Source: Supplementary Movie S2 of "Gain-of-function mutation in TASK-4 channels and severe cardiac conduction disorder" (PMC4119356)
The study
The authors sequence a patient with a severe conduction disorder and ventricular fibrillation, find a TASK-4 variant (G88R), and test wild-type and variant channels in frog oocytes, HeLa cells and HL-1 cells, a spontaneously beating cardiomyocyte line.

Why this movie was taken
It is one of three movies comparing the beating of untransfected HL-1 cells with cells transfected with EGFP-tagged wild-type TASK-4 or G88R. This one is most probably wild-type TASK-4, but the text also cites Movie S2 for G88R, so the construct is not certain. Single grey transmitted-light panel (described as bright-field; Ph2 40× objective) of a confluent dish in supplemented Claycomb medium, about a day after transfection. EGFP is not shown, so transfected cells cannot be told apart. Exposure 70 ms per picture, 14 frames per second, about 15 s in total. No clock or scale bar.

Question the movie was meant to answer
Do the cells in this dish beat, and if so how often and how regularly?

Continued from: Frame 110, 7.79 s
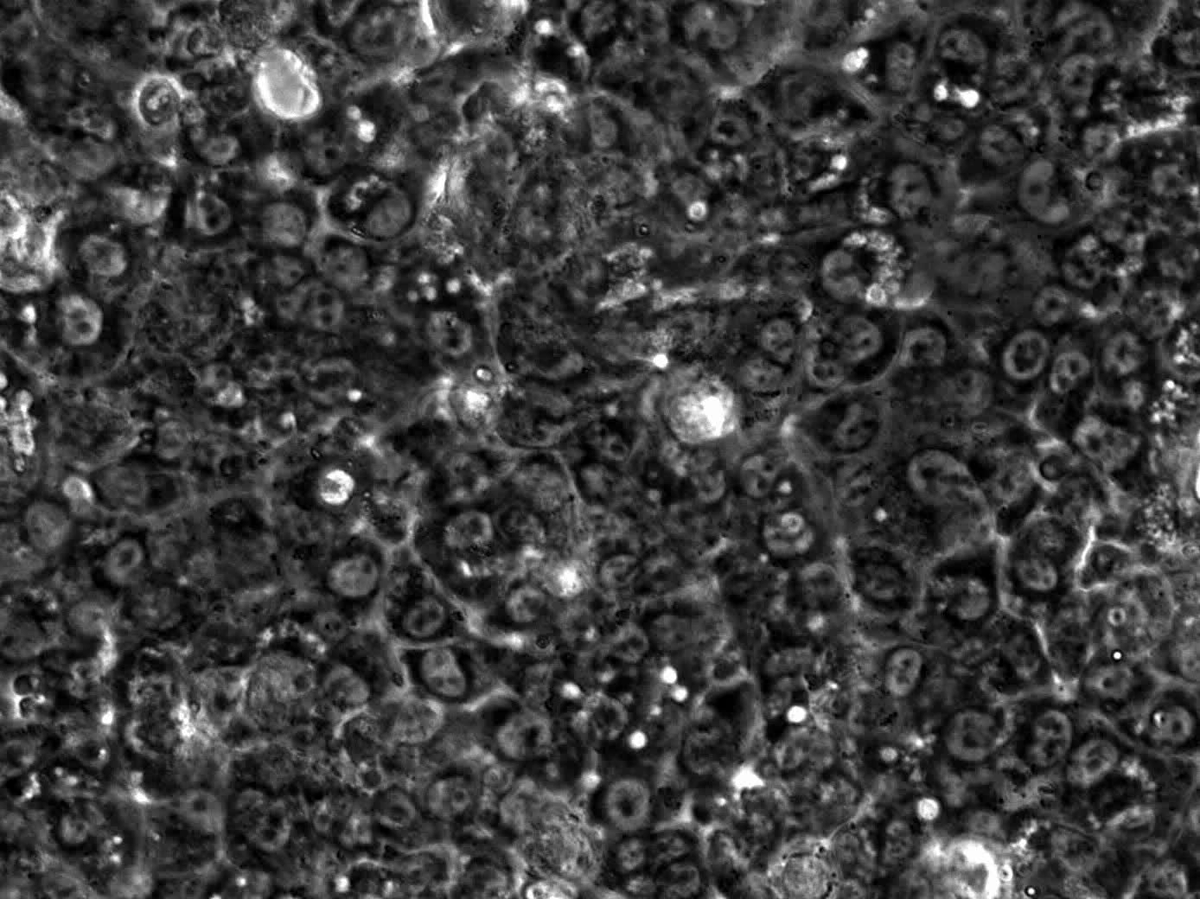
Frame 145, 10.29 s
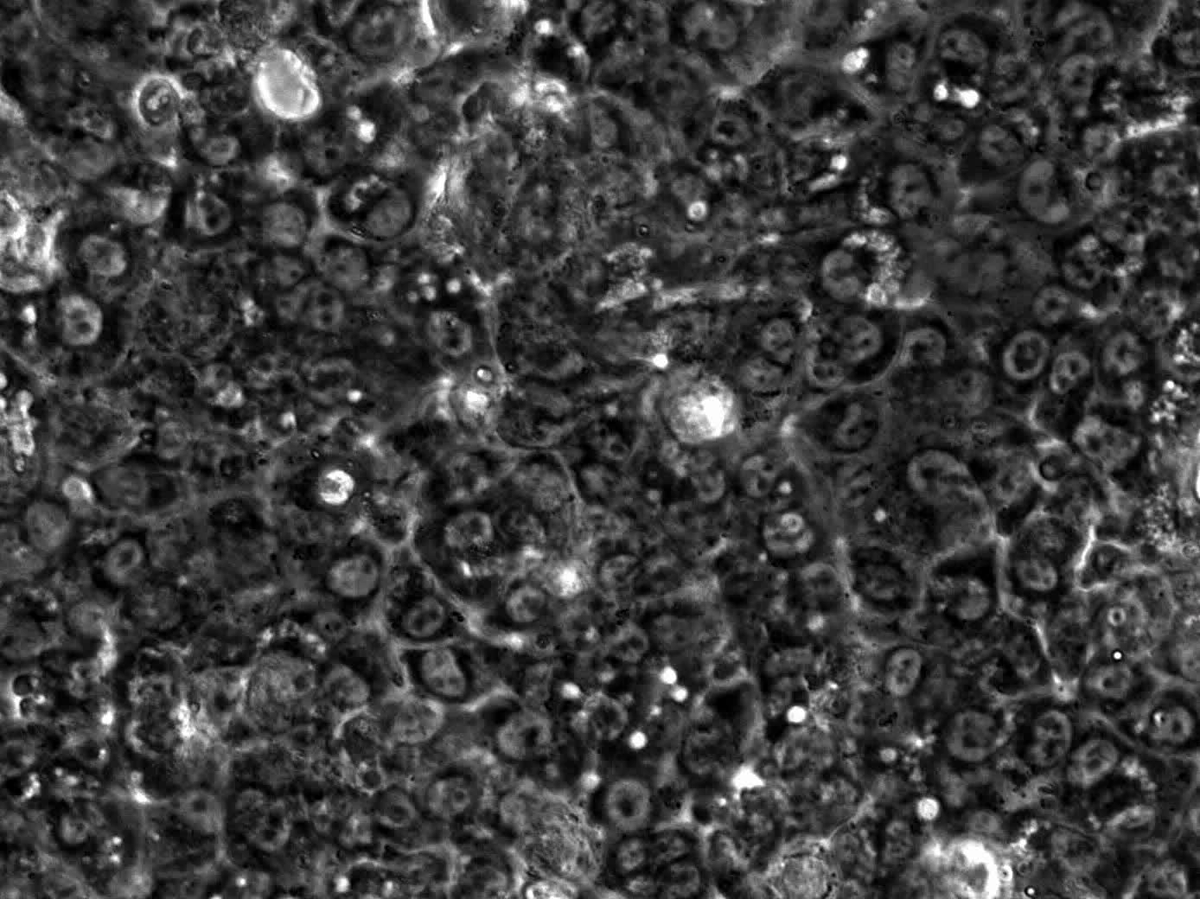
The rhythm continues, with beats at about 7.96, 8.47, 8.99, 9.51 and 10.02 s. At 10.29 s the cells are relaxed, and nothing suggests contracture or loss of attachment. The interval, about 0.514 s, is a few milliseconds longer than at the start.

Such a slight lengthening means that the pacemaker takes marginally longer to reach threshold. Cooling of the dish or waning adrenergic drive could do that, and a change this small is no sign of block or failure. The pull of the central cells is as strong as before, so calcium release and force are keeping up with the rate.

Apart from the beats, a round vacuole in a cell at the left margin has been enlarging steadily and is now wider than at the start, pushing its refractile rim outward. Water entry or fusion of endosomes would both swell a vacuole over seconds; stress after transfection is one possible cause, but nothing here tests it. The ring-shaped body in the vesicle-rich cell persists without moving in time with the contractions.

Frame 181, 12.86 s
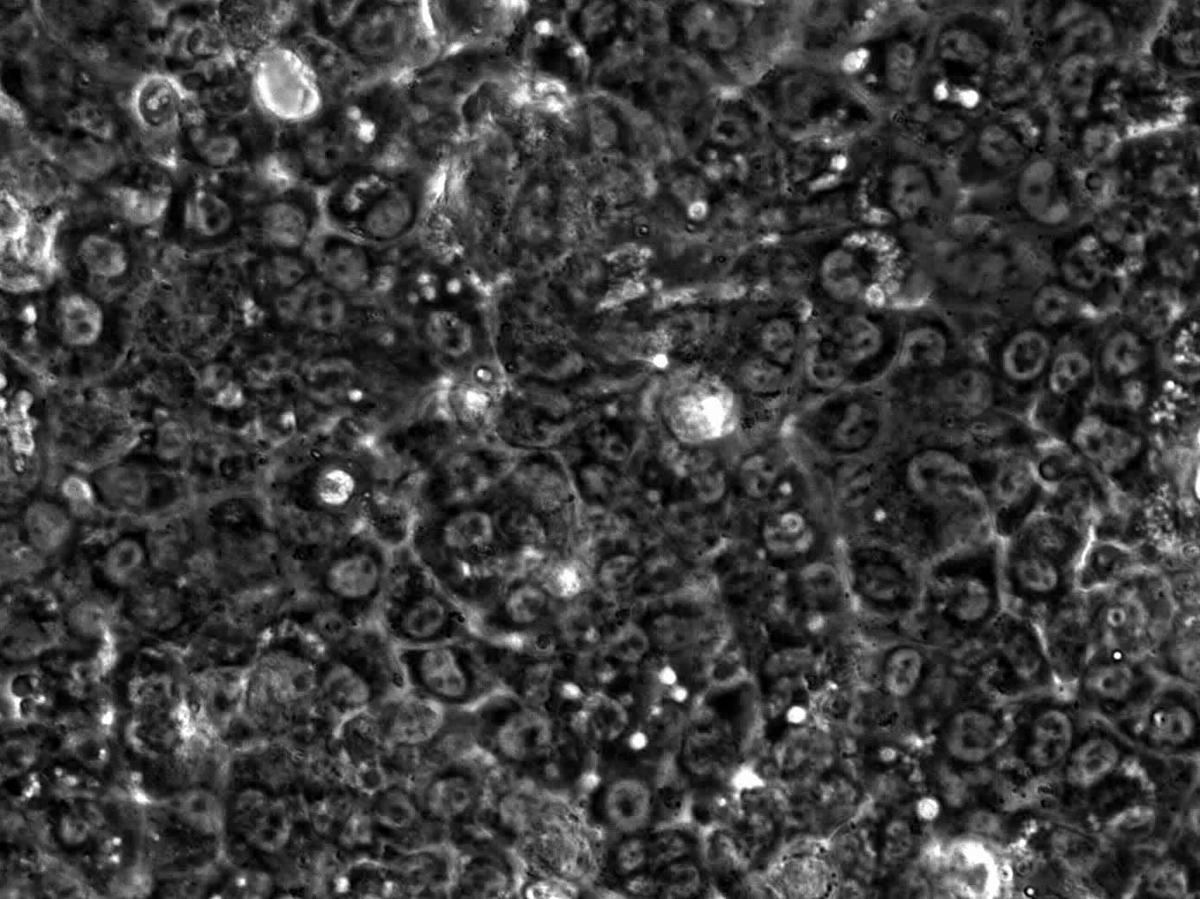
The HL-1 sheet beats five more times, at about 10.53, 11.05, 11.57, 12.08 and 12.60 s, and has relaxed again at 12.86 s. The cells around the paired nuclei draw together at each beat, and the upper-left groups follow as before, so the pattern of activation has not changed.

The interval is now about 0.516 s, or 116 per minute. There is no dropped beat, pairing or wandering of the contracting centre, which argues against intermittent conduction failure or competing pacemakers within this field. Any potassium current added here leaves enough inward current to reach threshold every time.

The vesicle-rich cell has kept its ring-shaped body, now a rounder vacuole-like structure, since it opened earlier. The change has not reversed, so it is best read as slow vesicle or vacuole remodelling and not as weak contraction.

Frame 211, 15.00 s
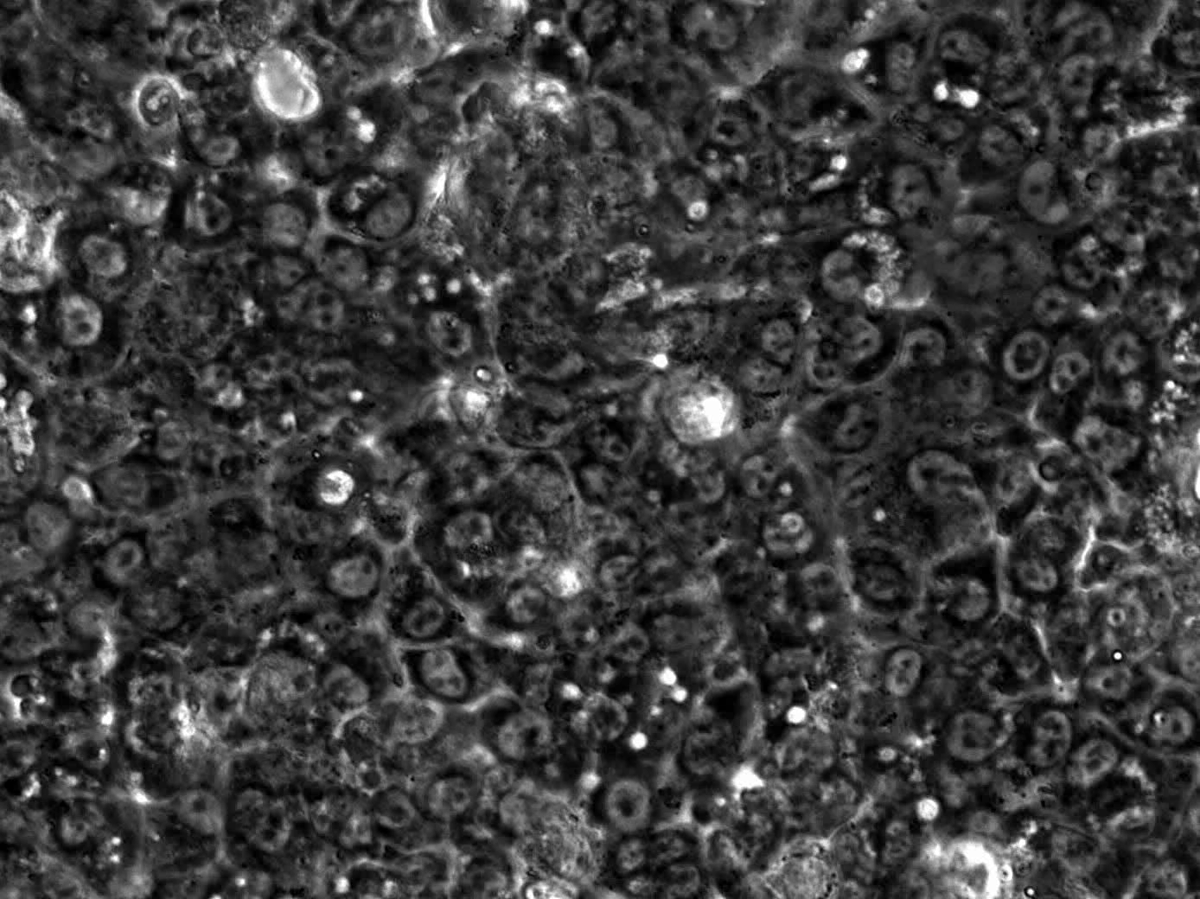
The sheet beats to the end, at about 13.12, 13.63, 14.15 and 14.67 s, and is in diastole at 15.00 s with all its cells attached. That makes 29 twitches in 15 s, at a mean interval of 0.513 s or about 117 beats per minute. The interval has varied by only a few milliseconds, mostly through a slow lengthening from about 0.508 to 0.518 s.

The central cells pull as far in these last beats as in the first ones, so neither force nor coupling has visibly declined. A stable pacemaker is evidently reaching threshold twice a second and driving several separate contractile groups.

Added TASK-4 current should oppose that pacemaker, but this dish alone cannot show whether it did. The current may be absent from the pacemaker cells, too small to stop them, or slowing them from a faster starting rate. Deciding needs the matched untransfected dish, the confirmed construct, and voltage recordings from identified transfected cells.

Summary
HL-1 beating depends on pacemaker currents bringing some cells to threshold, gap junctions spreading the action potential, and calcium-triggered myofilament shortening. Added TASK-4 current should oppose the first step.

The sheet beats throughout. It rests until about 0.21 s, twitches at 0.31 s and then contracts 29 times in 15 s. At each beat the crowded cells around the paired nuclei shorten and draw their neighbours inward by up to about a fifteenth of a nuclear width, and they return to rest within about 0.2 s. Smaller groups, toward the upper left and at the margins, contract at every beat too, while many cells between them hardly move. The upper-left groups follow the central group by about 20 ms. Force does not decline, and there is no contracture or detachment.

The faint steps in the kymograph, about half a second apart, keep the time of these beats. Its line runs through a weakly moving part of the sheet and so shows them poorly. Most of the still pictures fall in diastole, and beats last only one or two pictures, which is why they are easy to miss. Apparent differences in strength from beat to beat come largely from how the 14 pictures per second sample so short a twitch.

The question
Yes, the cells in this dish beat, at about 117 per minute (mean interval 0.513 s) and very regularly. The intervals have a standard deviation of less than 4 ms, most of it a slow lengthening from about 0.508 to 0.518 s, and no beat is dropped or added. The rhythm is not a video-encoding artefact: cells move toward fixed centres and recoil, and the companion movies, measured in the same way, have different rates.

If the companion movies also run at 14 pictures per second, Movie S1 beats at about 166 per minute and Movie S3 at about 53, both regularly. If S1 is the untransfected dish, S2 wild type and S3 G88R, this order would fit slowing by TASK-4 current, more strongly with the variant. It is one field per condition, the construct in S2 is uncertain, and transfected cells cannot be seen, so these movies alone do not establish the cause.

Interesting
First, separate contracting groups keep a fixed order and a fixed lag across cells that barely move. Conduction through weakly contractile cells could explain this, as could slower excitation-contraction coupling in the later groups. I am confident of the lag but not of its cause. In another study, contracting HL-1 cells had no detectable HCN protein, yet strongly beating clusters often lay near HCN4-expressing ones (PMC4490601), so the pacemaker here may be cells that do not pull. Voltage imaging with a gap-junction blocker, followed by HCN4 staining of the same field, would test it.

Second, a round vacuole in a cell at the left margin swells steadily, its diameter growing by roughly 40% in 15 s, and a compact refractile body in the vesicle-rich cell opens into a ring between about 4.4 and 6.6 s and stays so. Neither follows the beat. Endosome fusion or water entry, possibly after transfection stress, could explain this. I am sure of the changes and unsure of the cause; LysoTracker, a viability dye and mock-transfected controls would test it.

Third, the paired nuclei that seem to share one outline lie at the focus of the strongest contraction. This could be a large binucleate myocyte, or two cells in overlapping layers, since dense HL-1 cultures tend to grow that way (PMC4490601). My confidence is low to moderate. Membrane, DNA and sarcomere staining would decide.

